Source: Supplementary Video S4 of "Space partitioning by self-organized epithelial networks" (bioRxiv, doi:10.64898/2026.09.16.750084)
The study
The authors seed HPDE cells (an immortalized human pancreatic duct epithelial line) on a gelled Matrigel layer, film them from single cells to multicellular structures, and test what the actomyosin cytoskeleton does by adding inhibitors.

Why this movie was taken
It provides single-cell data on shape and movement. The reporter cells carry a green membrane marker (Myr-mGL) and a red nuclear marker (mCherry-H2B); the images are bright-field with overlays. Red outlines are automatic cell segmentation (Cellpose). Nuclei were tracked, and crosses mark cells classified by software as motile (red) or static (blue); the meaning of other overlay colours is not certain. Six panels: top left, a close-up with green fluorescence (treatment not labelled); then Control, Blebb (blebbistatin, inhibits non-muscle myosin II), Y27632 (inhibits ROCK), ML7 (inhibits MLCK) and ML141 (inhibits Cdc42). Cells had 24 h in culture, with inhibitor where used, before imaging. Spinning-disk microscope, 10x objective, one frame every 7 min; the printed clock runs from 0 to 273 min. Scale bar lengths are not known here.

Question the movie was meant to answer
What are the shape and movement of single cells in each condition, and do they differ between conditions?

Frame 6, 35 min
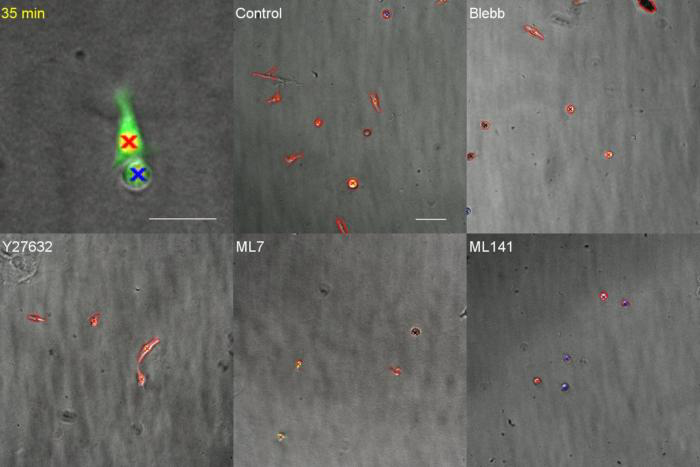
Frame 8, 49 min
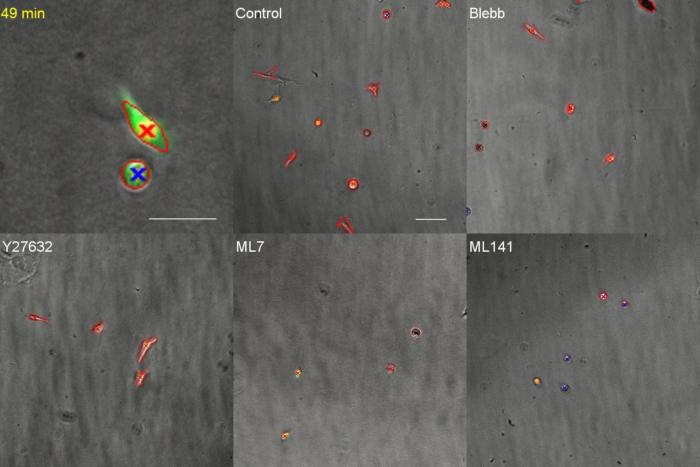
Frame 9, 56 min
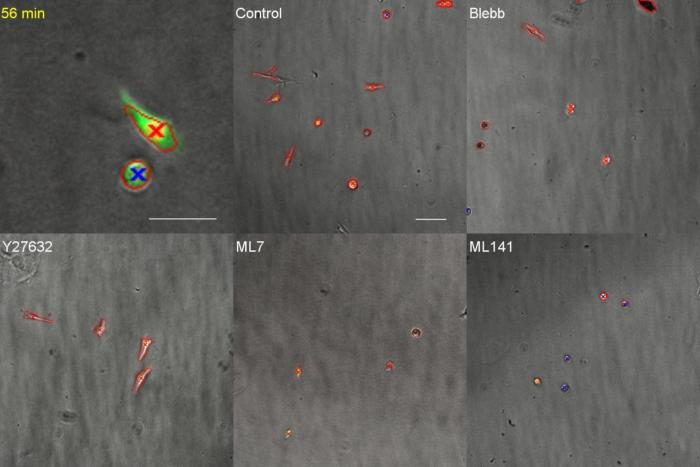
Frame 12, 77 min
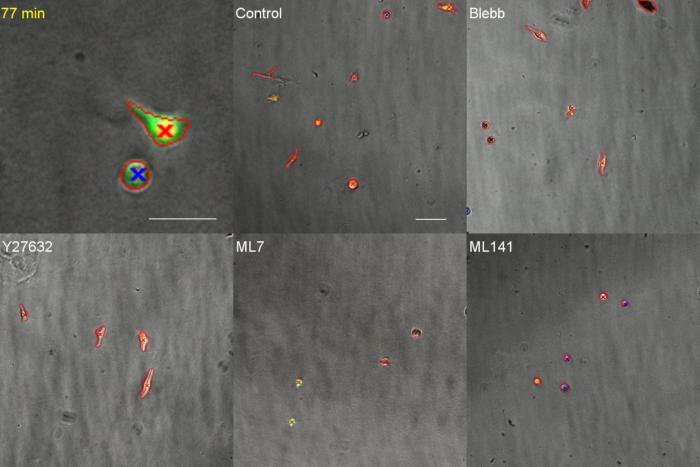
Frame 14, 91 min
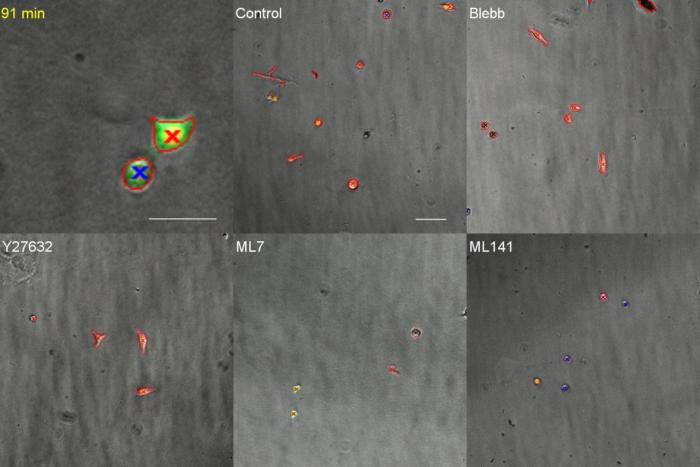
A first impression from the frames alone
A previously static body appears to leave along the route its visitor took about an hour earlier. Frames: one round body enters at the edge by 35 min, creeps up to a body that has not moved since 0 min, stays close from about 70 to 119 min, then goes back out by nearly the same route and reaches the edge at 147 min. The static body holds its place until 161 min, then moves from 168 min and reaches the same edge point by 210–217 min. As read from the contact sheets, the two exit routes overlap closely, with a lag of about 60 min. The notes record both departures but not the shared route. Established: migrating cells can leave matrix, membrane remnants or mechanical tracks that bias later cells. Inference: the visitor may have left a trail or groove, and contact may have woken the static cell. A pre-existing gel groove or rolling debris is also possible, and two tracks can coincide by chance.

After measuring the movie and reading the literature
A resting cell leaves along its visitor's route
In one blebbistatin-treated field, one cell that had sat still for over two and a half hours moved to where a visiting cell had paused and then left almost exactly along the visitor's exit route, about an hour behind it; this was seen once, and because a cell already lay on part of that route at the start, what made the route is unknown.

One event, two cells, one field. The cause cannot be tested here: no membrane label, matrix stain, beads or raw 16-h tracks are available for this field.

The observation holds. In the blebbistatin field a round body stayed within about 0.3 pixel (SD) of one place from 0 to 161 min. A second body entered from the left edge at 28-35 min, came to within 12-13 pixels, about touching, at 84-112 min, and left by 147 min, retracing its way in to a median of 0.15 pixel. The resting body then changed shape, put out a bright protrusion and moved. It went first to where the visitor had rested, then followed the visitor's exit, on average 0.36 pixel away and 63 min behind. A cell is about 9 pixels wide. The first part of the departure, 9-11 pixels off the route, is its own.

Drift is below a pixel, no frames are mirrored or repeated, and the resting body never moved during the visit, so identities were not exchanged. Turned copies of the departure and random walks rarely or never match (p about 0.003 or less). But the event was picked after the fact and the final stretch is nearly straight, so only the joining place and heading need explaining. Chance keeps about 30%.

The interpretation stays open. A spindle-shaped cell already lay along the outer half of the route at 0 min; it may be the same visitor. A faint streak and a small object beside the turning point were there from the first frame. No trail is visible afterwards. Waking by contact has no real support: the resting cell moved about 50 min after the visitor withdrew, and about 90% of blebbistatin cells are motile anyway. The crosses on both bodies are dark rather than clearly red, so live nuclei remain to be confirmed.

Retracing itself is ordinary here: 5 of 15 eligible tracks, none of 3 in Control, including an ML7 pair that met and parted along matching paths. Reuse by a clearly different cell was seen once. The other two movies opened are too coarse.

The preprint does not report shared routes in the text and figures examined. Spatial memory is established for MDCK and Caco2 cells and trail following for tumour cells; blebbistatin reduces fibroblast membrane tracks.

I judge this a real, unreported single event and a new case of a known kind. The deciding test is path overlap between different cells in the full tracks against shuffled tracks.

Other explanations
Within the 55% guidance: (a) fresh trail left by this visitor, about 20%. For: join at the visitor's resting place, 63-min lag. Against: outer half occupied before the visit; no trail seen. (b) trail left by earlier cells, about 10%. For: spindle at 0 min. (c) pre-existing gel groove or texture, about 25%. For: streak and small oblique object by the turning point at (496,132), both there from frame 1. Against: streak and stripes are vertical, the route is diagonal.
Outside it: chance, about 30%. For: event chosen after the fact, nearly straight final segment, many cells retrace anyway. Against: p of about 0.003 before selection. Attraction to something beyond the left edge, about 11%. For: same exit point. Against: does not explain the detour; cannot be seen. Passive motion, debris or frame artefact, about 3%. Identity swap, about 1%: the static body stayed put throughout the visit.

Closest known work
PMC8257581 (opened), nearest: MDCK and Caco2 cells leave long-lived footprints with fibronectin and laminin, stay on visited ground, and later cells move further on conditioned substrate. Same: reuse of visited ground. Differs: coated or patterned substrates, not Matrigel; population conditioning, not one cell leaving on one visitor's route. Left as new: only this single two-cell event, on Matrigel with blebbistatin.
PMC9091308 (opened): single MCF10CA tumour cells follow a leader's hyaluronan/vesicle trail; the trail was imaged.
PMC10431708 (opened): cancer cells follow fibroblast membrane tracks; blebbistatin REDUCES track deposition, against that mechanism here.
PMC8956187 (opened): single cells align collagen and guide themselves.
PMC6175826 (search result only): plastic matrices let cells open channels.

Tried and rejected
Drift and mirrored or repeated frames: rejected. Visible trail in late-minus-early background: none on the diagonal route; only a faint mark where the static cell sat and a fading vertical streak. Debris-spot drift tracking in a check failed and was replaced by phase correlation. First tracking script crashed. The field-wide reuse search missed the Blebb event, so its zeros are not used as evidence of absence. Red crosses as proof of live, motile nuclei: withdrawn after the colour check.

